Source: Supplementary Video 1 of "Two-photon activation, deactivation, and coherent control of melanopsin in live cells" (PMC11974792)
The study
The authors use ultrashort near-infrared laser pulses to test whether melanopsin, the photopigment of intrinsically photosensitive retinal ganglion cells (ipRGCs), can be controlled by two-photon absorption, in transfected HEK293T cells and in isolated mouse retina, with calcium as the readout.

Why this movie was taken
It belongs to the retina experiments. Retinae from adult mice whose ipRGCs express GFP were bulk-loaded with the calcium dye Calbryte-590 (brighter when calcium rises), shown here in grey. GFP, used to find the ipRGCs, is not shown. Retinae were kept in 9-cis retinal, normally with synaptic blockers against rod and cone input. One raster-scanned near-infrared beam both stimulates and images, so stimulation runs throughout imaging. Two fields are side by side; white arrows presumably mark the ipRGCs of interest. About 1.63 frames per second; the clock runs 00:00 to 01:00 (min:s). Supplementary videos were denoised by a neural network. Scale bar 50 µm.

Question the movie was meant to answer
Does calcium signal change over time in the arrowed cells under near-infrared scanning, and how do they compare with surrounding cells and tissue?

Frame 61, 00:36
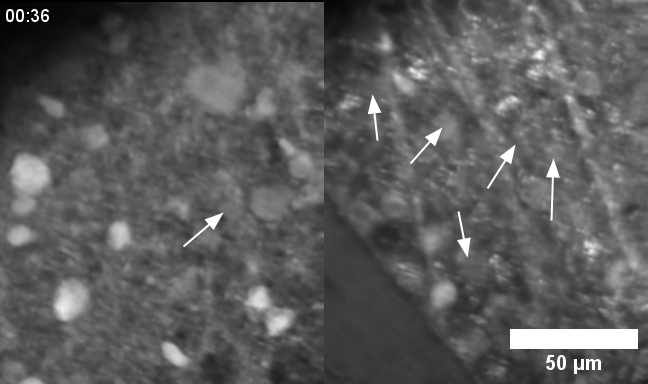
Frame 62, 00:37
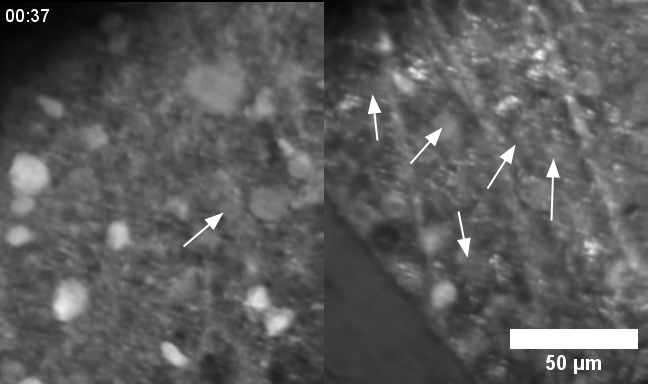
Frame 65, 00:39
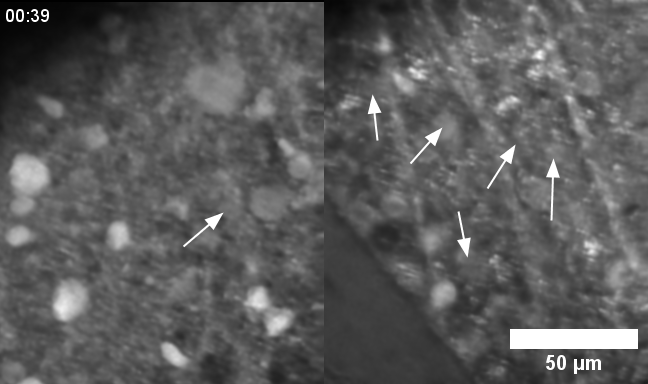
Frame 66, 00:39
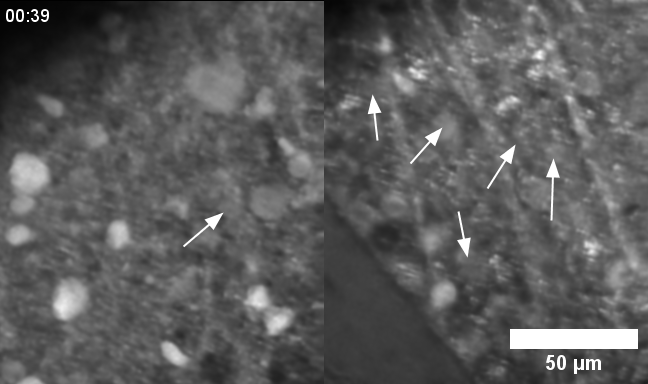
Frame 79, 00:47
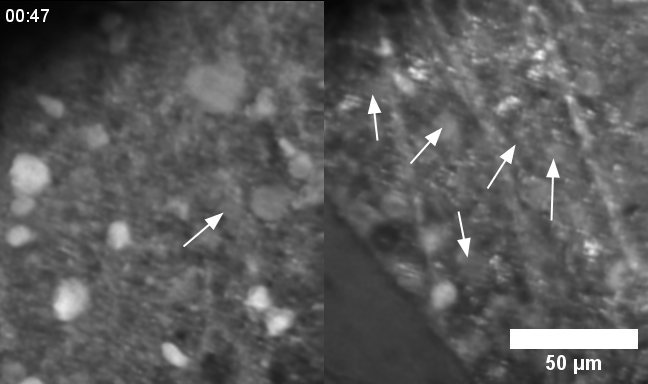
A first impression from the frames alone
A single unmarked cell has a transient-like rise and a slower, incomplete fall. Earlier measurements: the patch gains about 14% in three to four seconds, peaks at about 36 s, then loses half of the gain by 47 s, while nearby bright cells are steady. This is the most calcium-like waveform in the movie, and it is not in an arrowed cell. It shows that the dye can report a modest event. Inferred sources: spontaneous firing, residual or gap-junction input, a direct laser effect, or an ipRGC with GFP too weak to be marked.

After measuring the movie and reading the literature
One unmarked retinal spot brightens once under scanning
In one mouse retina scanned with infrared laser light, one unmarked spot the size of a small cell brightened by about 15% within three seconds and then faded only halfway, most likely an ordinary one-off calcium signal, although its cause could not be tested.

What could not be tested comes first. Only denoised video exists, there is no scan-off or drug comparison, and the second movie is the same recording displayed brighter. The cause of this event is therefore inferred, and the count is one event in one patch.

The observation itself holds. In the single-arrow field a dim, soma-sized patch 35 µm from the arrowed cell brightens about 33 s into scanning. It gains 16% in about three seconds and loses half of that by frame 79. The brightening is about 7 µm across and stays in place. The surroundings neither shift nor change sharpness. None of 2,736 equal discs in the field rose more than 5%, against 13% for the patch. Of 70 cell-like blobs in the field, the only one passing the event test overlaps this patch.

Several results temper it. The left field has whole-image jumps, probably denoiser seams; the peak abuts one, and about half of the fall occurs at two of them, within the noise of such steps. The other half falls within blocks, so there is some real decline, but its time course is not reliable. The signal stays raised to the end of the film and creeps up against its ring, which a single burst of firing would not predict. It is not the only rise in the movie: five smaller right-field spots gain 7-15%, two at arrow tips and three unmarked, and some may be moving objects.

The likeliest cause is an ordinary, non-evoked calcium rise in one cell. All six arrowed positions are brightest in the first frames, and none rises by more than 1% when the patch does; the patch shows the opposite timing. Its mapped position has no obvious GFP in Fig. 5A, by eye at low resolution. The listed blockers spare intrinsic firing, inhibition and electrical coupling, and spontaneous or non-evoked transients are described in isolated ganglion cells and ipRGCs. A slow laser effect on one cell, or one cell moving into focus, remains possible. Input from a stimulated ipRGC has published precedent but no support in this movie.

The paper neither mentions nor plots the patch. Peak values of its inactive cells reach about 15%, so similar events may sit unremarked among its controls. What is left as new is a single unidentified instance. It suggests, without showing, that the dye can report a modest event, and that not every unmarked spot is flat.

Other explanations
(1) Direct laser effect, heating or damage raising calcium (~17%). For: continuous ~50 mW scanning, late onset, persistent plateau. Against: bright neighbours flat. No power or scan-off comparison for this field. (2) Axial shift or swelling of one cell (~10%). For: plateau; increment does not copy the resting structure (r = 0.14); slight slip in surround correlation. Against: fast rise, partial fall, constant surround sharpness. Movement confined to one cell cannot be excluded. (3) Denoiser artefact (~5%). For: peak abuts a seam; a right-field spot (602,148) also peaks at frame 61. Against: onset is within a block, gain persists in later blocks, the right field has no seams, no control disc does the same. (4) Unmarked ipRGC or gap-junction input from one (~8%). For: ipRGC coupling to displaced amacrine cells under synaptic blockade is published; the authors note low-GFP types. Against: no visible GFP at the mapped position in Fig. 5A (by eye, low resolution); no early decay; the arrowed cell changes only +0.7% at frames 57-61.

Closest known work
Nearest: PMC6198093 (passages opened), spontaneous background calcium transients in a dissociated mouse ganglion cell; same kind of signal, but isolated cells. What is left as new is only one instance in intact adult retina under infrared scanning, of unknown cell type and cause. PMC3146487 (passages opened): non-evoked calcium elevations in isolated ipRGCs attributed to spontaneous firing. PMC3812233 (passages opened): calcium imaging of adult mouse retina, no correlated activity in control; single-cell rhythmic events and waves when inhibition is blocked, which the listed drugs here do not do. PMC2774513 (passages opened): spontaneous somatic transients in developing ganglion cells. PMC7177749 (passages opened): prolonged transients under synaptic blockers, developing and drug evoked. PMC5411164 (passages opened): ipRGC-coupled amacrine cells respond under synaptic blockade, but sustained and tied to visible light. Caval-Holme et al., cited by the source, was not retrieved.

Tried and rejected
Lateral motion: shift 0.04 px or less. Focus change of the field: surround sharpness constant. Global gain: ring and eight other cells do not rise. Random fluctuation: 2,736 discs, maximum +5.0%. Replication in media-3: same recording, residual correlation 0.85-0.92 at matched frames. Fall entirely due to seams: rejected, about half lies within blocks. My earlier statement that seams affect the whole image: corrected, left field only. My earlier count of five unmarked right-field spots: corrected to three, as two lie at arrow tips; some may be moving objects. Synchrony of (602,148) with the patch: separate fields, not pursued. Exponential fit (2.8 s): crosses a seam, not used. GFP at the patch: read only by eye.

